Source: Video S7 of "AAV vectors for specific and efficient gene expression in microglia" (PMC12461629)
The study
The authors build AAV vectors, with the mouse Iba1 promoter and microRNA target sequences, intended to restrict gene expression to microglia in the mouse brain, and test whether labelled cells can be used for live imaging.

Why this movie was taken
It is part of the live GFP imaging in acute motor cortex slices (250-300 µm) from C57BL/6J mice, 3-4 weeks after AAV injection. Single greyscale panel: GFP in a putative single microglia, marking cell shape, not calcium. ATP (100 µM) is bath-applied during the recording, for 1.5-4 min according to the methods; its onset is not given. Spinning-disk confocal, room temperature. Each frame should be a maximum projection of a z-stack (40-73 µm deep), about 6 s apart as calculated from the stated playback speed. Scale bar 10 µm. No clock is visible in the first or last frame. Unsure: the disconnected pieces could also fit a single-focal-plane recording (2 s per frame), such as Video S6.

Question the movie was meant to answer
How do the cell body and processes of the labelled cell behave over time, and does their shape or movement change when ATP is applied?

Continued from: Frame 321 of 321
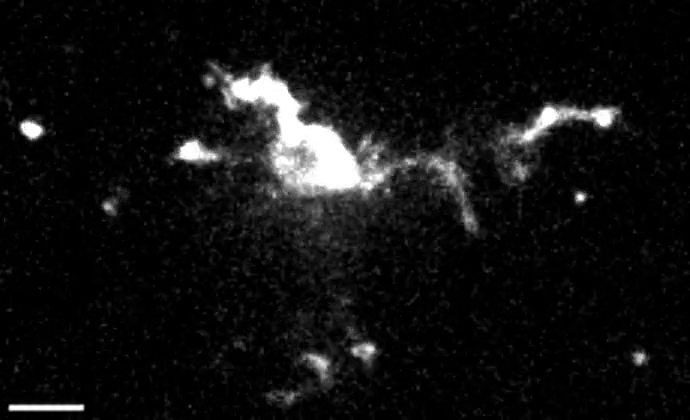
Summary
Microglia survey brain tissue by turning over actin-driven processes around a stable body, and sense nucleotides through purinergic receptors. Times assume 6 s per frame; at 2 s they are one third as long.

In the first 4 min, this cell remodels slowly. The ATP label runs from about 4 to 8.5 min (frames 40-85). After about 16 little-changed frames, the outline starts changing about twice as fast, from about 5.6 min (frame 57), and protrusions appear on several sides. The thick arbor divides into lobes, small pieces appear around and below the body, and the visible area rises to about a third above its starting level by 7.5 min (frame 76). Remodelling peaks at nearly three times the pre-ATP rate at about 10-11 min (frames 101-111), after the label has gone. The thin branch advances roughly 8 µm in forward and backward steps until about 13 min (frame 131), then withdraws. By about 16.5 min (frame 166) area and rate are near pre-ATP levels, and later turnover is quiet, although a body-margin ruffle rises at 26-28 min. By 32 min the cell broadly resembles its starting form. Its body never migrates.

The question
The movie answers partly. The body stays in place while its margin ruffles, and the processes move throughout, including before ATP. Shape and movement do change after the label: multi-sided protrusion from frame 57, net outgrowth and lobing by frames 69-76, strongest ruffling at frames 101-111, then recovery by about frame 166. This fits a transient, reversible ATP response with outgrowth on many sides rather than toward one target. Two other cells in the study's ATP movies also remodel faster after the label and later settle. It still cannot prove cause: there is a short baseline, no vehicle control, uncertain timing and possible depth shifts. Movies without an ATP label also show vigorous ruffling, but at an interval not known here, so rates cannot be compared. Three steady isolated spots argue against a field-wide focus shift; a fourth fades.

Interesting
1. The fastest remodelling comes 16-26 frames after the ATP label ends, here and in both other cells, although the label lasts 36 frames in one of them and 46 in the other two. Falling ATP, or its products ADP and adenosine, may be a second trigger. The timing is fairly secure, the cause a guess; test with vehicle washout, non-hydrolysable ATP, and P2Y12 or adenosine-receptor blockers.

2. The cell regains much of its original layout: overlap with its early outline falls from about 0.8 to 0.4 near frames 90-110 and recovers to about 0.7 by the end. A lasting scaffold, perhaps microtubules or adhesions, may survive while actin and cytoplasm rearrange. Moderate confidence; test with membrane and microtubule labels in full z-stacks, then disrupt each.

3. Thin sheets, rings and arches form and collapse within several frames (87, 112-118, 131-143). These could be sampling ruffles or macropinocytosis. I am fairly confident that they are transient, but not of uptake; test with fluorescent dextran, an actin reporter, and Rac or PI3K inhibitors.

4. A dim patch in the body is present from frame 1 to frame 321, so ATP did not create it. It could be a vacuole, phagolysosome or nucleus-related exclusion of GFP; test with nuclear, CD68 or LysoTracker labels.

